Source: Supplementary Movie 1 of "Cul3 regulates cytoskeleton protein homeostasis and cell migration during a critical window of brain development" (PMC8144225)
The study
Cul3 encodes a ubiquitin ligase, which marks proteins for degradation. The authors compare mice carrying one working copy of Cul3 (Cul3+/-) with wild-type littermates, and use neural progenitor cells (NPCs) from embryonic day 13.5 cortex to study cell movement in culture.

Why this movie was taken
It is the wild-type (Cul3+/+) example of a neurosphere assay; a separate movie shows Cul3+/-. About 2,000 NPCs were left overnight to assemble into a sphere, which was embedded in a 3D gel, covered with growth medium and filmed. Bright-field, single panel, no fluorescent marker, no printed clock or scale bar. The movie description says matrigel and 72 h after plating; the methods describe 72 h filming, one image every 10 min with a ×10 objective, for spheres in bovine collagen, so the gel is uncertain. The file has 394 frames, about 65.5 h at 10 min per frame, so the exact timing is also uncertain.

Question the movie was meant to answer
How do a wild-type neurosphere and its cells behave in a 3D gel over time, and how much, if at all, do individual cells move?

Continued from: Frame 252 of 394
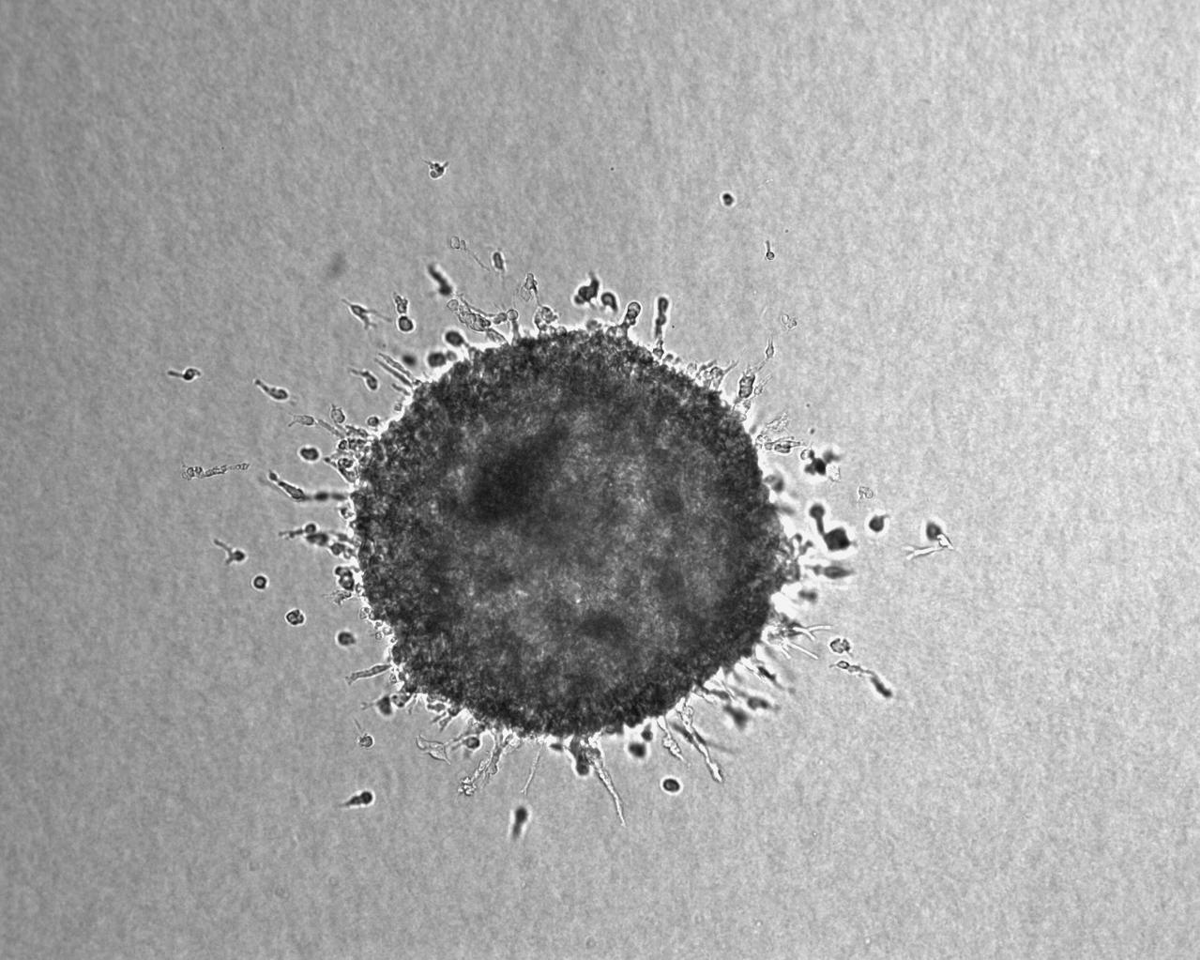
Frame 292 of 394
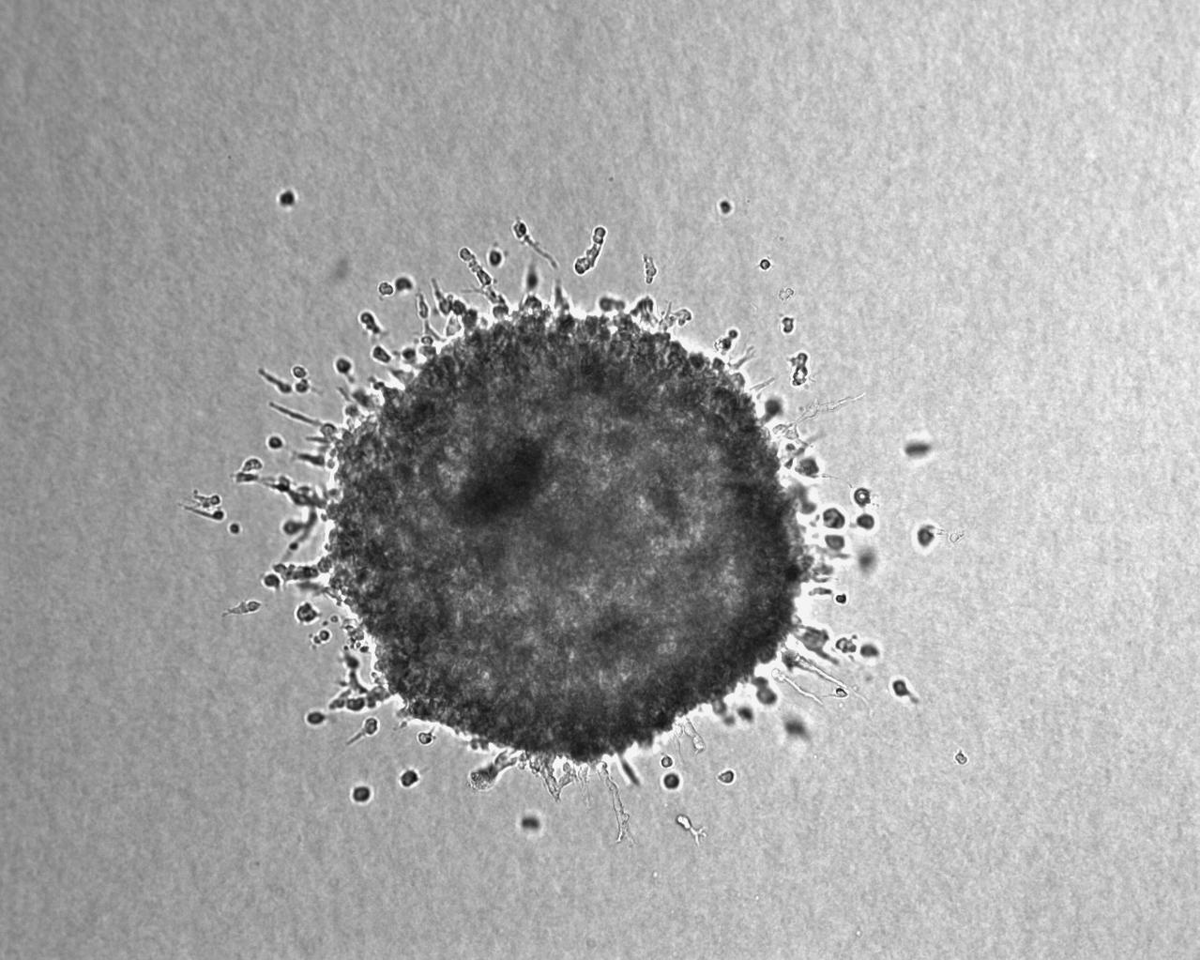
Wild-type progenitors now move both out and back, so the scatter of cells widens little even as new ones leave. Above the sphere, a paused cell grew a long process pointing partly toward the sphere, then followed it for about 4 to 5 h, covering nearly half a sphere radius. Process first, body second suits renewed polarity followed by nuclear pulling, and shows that the earlier reversal was not unique. Nearby, another cell moved outward to nearly a radius from the rim, then rounded and stopped within about 2 h. At the lower end of the busiest flank, one covered about half a radius in 3 to 4 h before stalling as a small rounded body, possibly resting or dying.

The returning leader has halted beside its rounded neighbour. It then turned its polarity outward again, holding a long process away from the sphere for about 3 h, but its body did not follow and the process has shortened. Extending a process is therefore not enough to move a cell; grip at its tip or the pull on the nucleus may be missing. Inward moves could reflect attraction to the sphere or random turning.

The sphere widened by about 10% over a nominal 6.7 h, narrowing the gap to stationary cells. Its dark patch holds its place and is now a compact oval, arguing against large-scale tumbling of the interior, though not settling whether those cells are dense or dying.

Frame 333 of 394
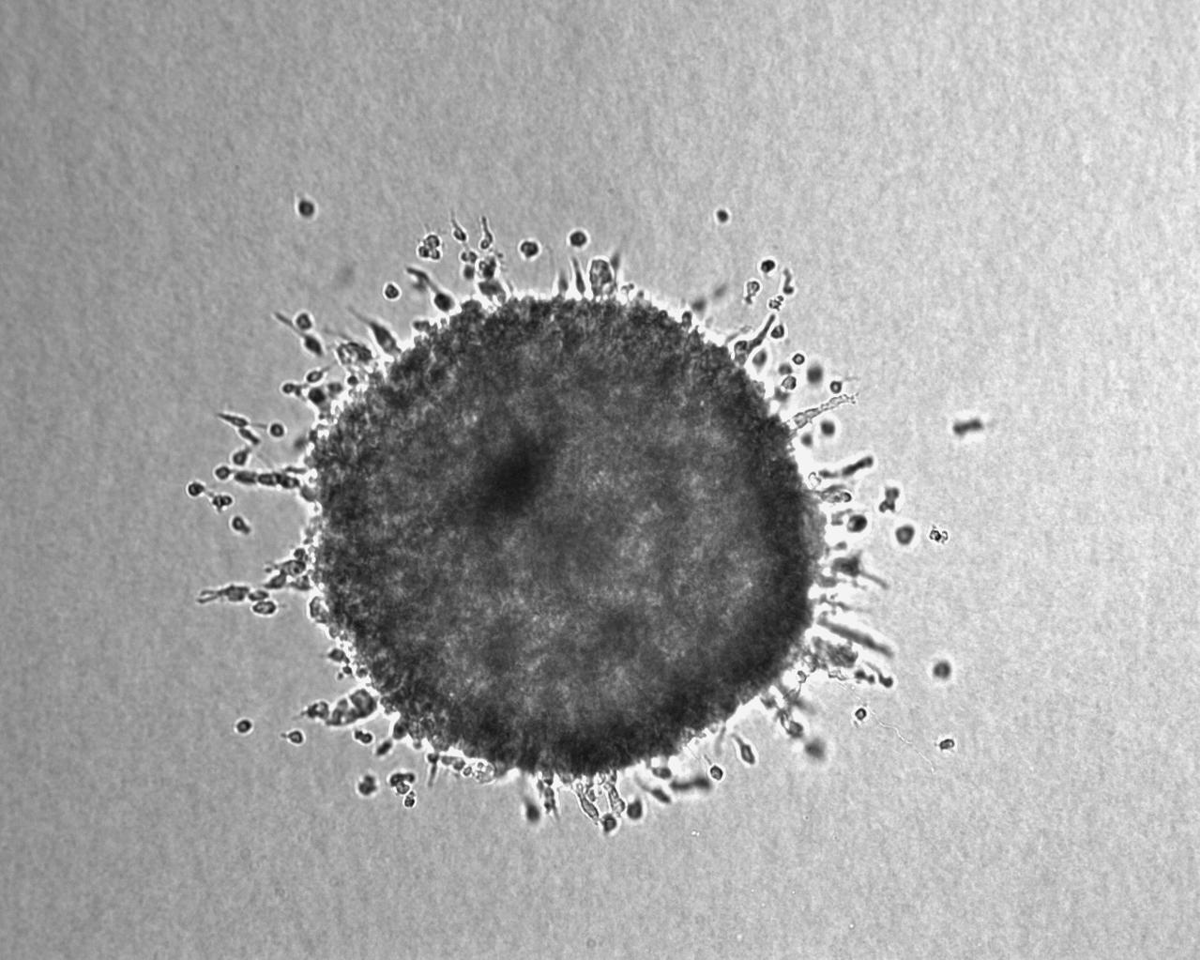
Wild-type progenitors still alternate between long rests and short moves, in both directions, so cells keep moving while the halo gains little reach. On the flank that was quiet early on, a dark cell stayed put for over 2 h, stretched, advanced about a fifth of a sphere radius in roughly 2 h, then stopped again. On the busiest flank, the former leader put out only short processes beside its rounded neighbour and made no outward progress throughout, so it is resting.

Below the sphere, one cell made a complete excursion. Behind a branched process it moved outward by over a third of a radius in about 90 min and stopped, drawing the process in. It then grew a new process toward the sphere and travelled back by about two-fifths of a radius in under 4 h, ending close to the advancing rim. The reversal began with a new leading process, so it looks like active repolarisation rather than recoil. Above, an elongated cell or short file stretched to nearly half a radius, then shortened into a broad body at the rim. Retraction probably drew it in, helped by the rim's own advance. Short files elsewhere suggest cells reuse paths or contact one another.

The sphere widened by only about 8% over a nominal 6.8 h. Its dark patch stays in place and keeps about the same size, so whatever makes it is stable over these hours.

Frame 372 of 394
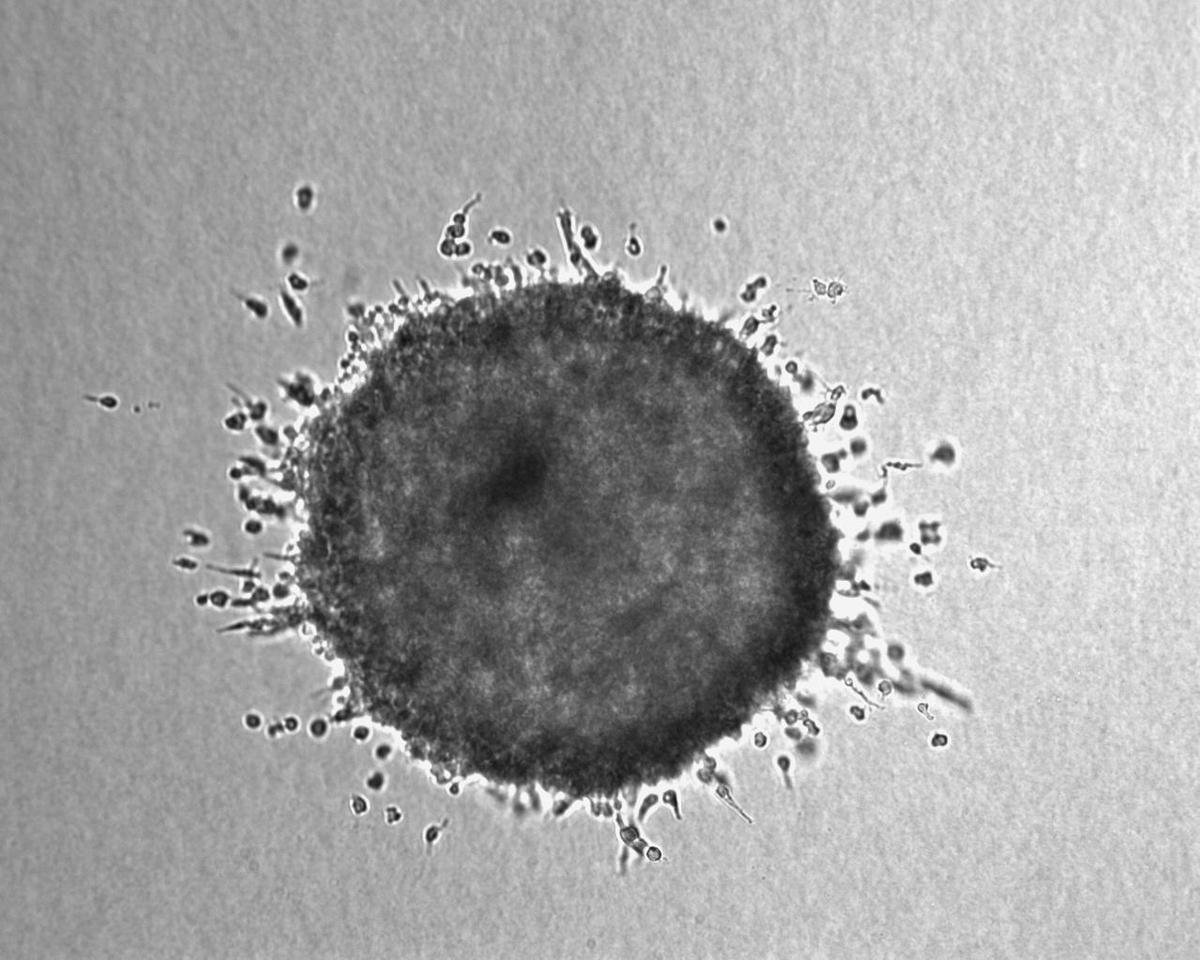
Wild-type progenitors can still start new excursions late in the recording, so the long rests do not mean the population has run out of motility. The former far leader, which had rested beside its rounded neighbour for many hours, pushed a long, thin process outward again; its body followed by roughly a sixth of a sphere radius, then the process shortened and it stopped for about 2 h. The same cell has thus gone out, come back and set out again, which fits reversible switching of polarity better than a fixed fate. The small rounded cell lower on that flank, which I suspected of dying, remains in place.

On the opposite flank, another cell broke from the head of a short file and moved outward by about a third of a radius in about 4 h, in steps separated by a pause of roughly an hour. It now lies roughly four-fifths of a radius from the rim. Its process still points outward, so polarity appears to outlast movement; perhaps traction or nuclear pulling comes and goes. Fragments behind it could be pieces of a trailing process or unrelated debris. Elsewhere, a slender stalk extended by about a third of a radius, though blur hides whether it holds one cell or several.

The sphere widened by about 7%. Its dark patch persists without clearly growing or shrinking.

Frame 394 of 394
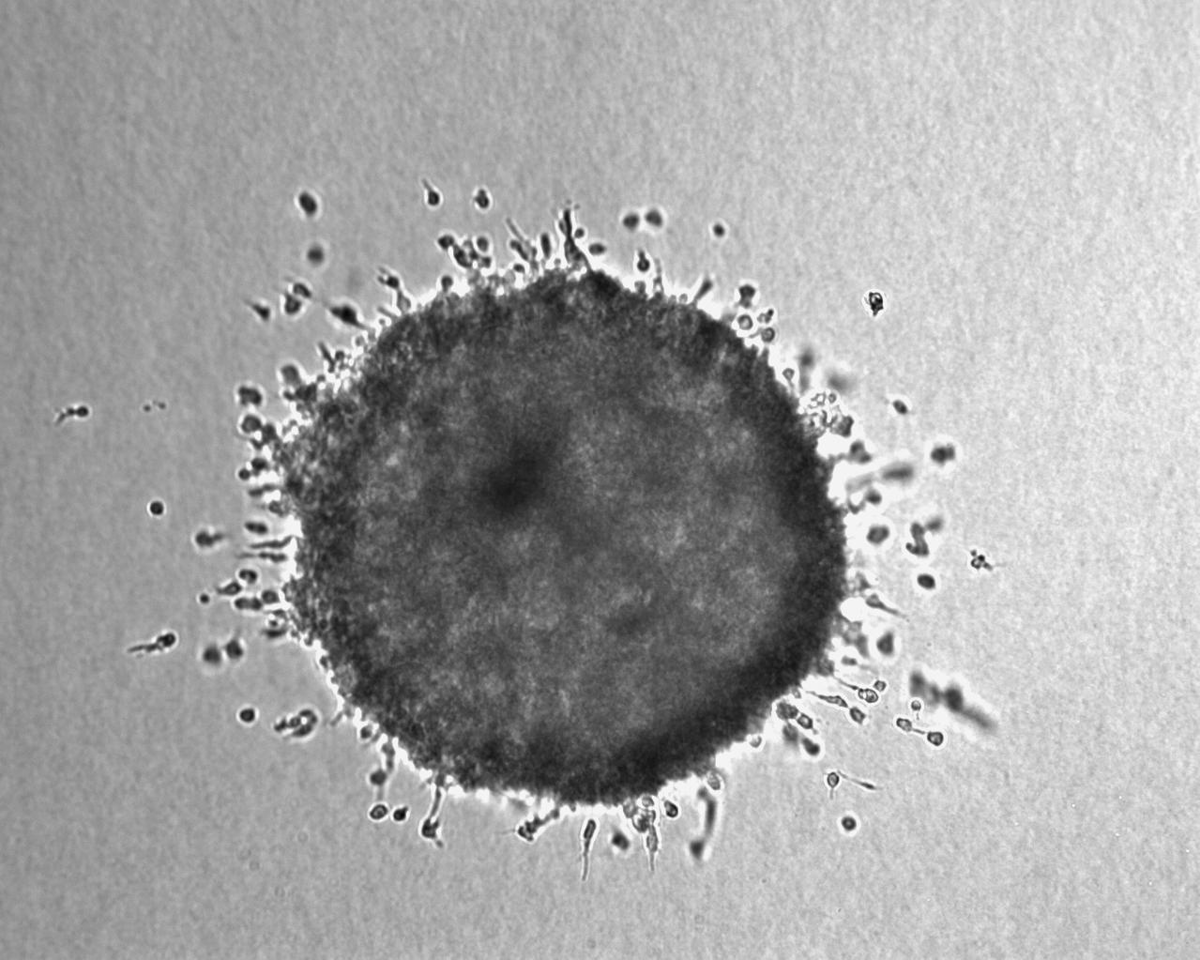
Wild-type progenitors end the recording still motile, each moving in short bouts while most neighbours rest. On the early-quiet flank, one cell pulled away from the rim behind an outward process, covered about a third of a sphere radius, then slowed. Below the sphere, probably a single cell moved a similar distance within about 2.5 h, then rounded. Above, another advanced by about a fifth of a radius in little over an hour, then compacted and held its place. Rounding at the end of a run suggests lost polarity or grip, since death or division cannot be confirmed.

The outer cell gained about another tenth of a radius, but not steadily: midway it turned a process toward the sphere and slipped back briefly before facing outward again. The fragments stayed behind, so they are no longer moving with it. The blurred stalk now appears as a file of several bodies separated from the rim, which favours several cells.

The sphere widened by about 3% and its dark patch persists. This one sphere gives the wild-type pattern of intermittent, individual, sometimes reversing escape; any Cul3 effect needs the comparison movie.

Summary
Wild-type progenitors held together by cell-cell adhesion send processes into the gel, and some then pull free one at a time. At the start, nearly all cells sat in a compact sphere. Fine processes appeared first, the first cells were free by about 3 to 4.5 h and several by 8 h, and escape spread around most of the rim by about 17 h, later on the flank opposite the busiest one. Most runs lasted roughly 1 to 4 h, followed by hours of rest, often rounded. The farthest cell ran for at least 6 h, covering more than a sphere radius, and stopped at about 28 h. It turned back at about 35 h, halted near 42 h, held an outward process for 3 h without moving, and set out again near 57 h. Excursions continued to the end, at about 65 h. Process extension followed by actomyosin-driven pulling of the nucleus probably explains these steps. Meanwhile the sphere widened about 2.6-fold despite losing cells, probably through proliferation together with loosening or flattening. Its rim caught up with resting migrants, so the halo stayed fairly narrow. All times are nominal.

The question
The movie answers this partly. A wild-type neurosphere expands while releasing motile cells in all directions, without an advancing front or lasting chains. Individual cells clearly move: they extend processes, usually travel up to about half a radius in one run and exceptionally more than one, stop, restart and sometimes reverse. Many show little net movement. Frames 52 and 102 show early escape, 152 and 202 the fast leader and its stop, 252, 292 and 333 inward returns, and 372 and 394 late motility. With no scale bar or marker, crowding at the rim and focus limits, it gives no true 3D speeds or motile fraction. One sphere cannot define the wild-type range or show a Cul3 effect. The Cul3+/- example also releases cells, widens about 2.4-fold and forms a dark patch, so neither widening nor the patch marks genotype.

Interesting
First, the sphere and its migrants probably pull the gel inward. An isolated body far above the sphere shifts toward it by about half the starting radius, a blurred body on another side by about 0.3, and a faint speck by about a third by frame 292. All three point roughly at the sphere, which stays centred; the best-tracked body moves little before about 17 h and then speeds up. In the Cul3+/- movie, a fibre lying in the gel is likewise drawn toward the sphere. Growth alone should push outward. Confidence is good that the gel moves inward, lower that cell traction rather than gel shrinkage does it. Embedded beads, with and without blebbistatin, would test it.

Second, a sphere staying spherical would have gained about 18-fold in volume, roughly one doubling per 16 h overall but one per 11 to 12 h between frames 102 and 202. Mouse cortical progenitors are reported to cycle in about 10 h at E12 and 18 h at E16, averaging 14 h [PMC5998983], so division alone would need nearly every cell cycling fast. Its centre also became lighter, not darker, over the first 38 h, which favours some flattening or looser packing. Confidence is high for widening, moderate that proliferation is not the whole cause. EdU labelling and 3D imaging of nuclei would separate these.

Third, several migrants return behind a process pointing inward, much faster than the gel shifts; one below the sphere completed an outward and return trip within about 7 h. They may sense the sphere or turn randomly. Confidence is good for the reversals, low for attraction. Tracking labelled cells beside a second sphere or a cell-free bead would test it.

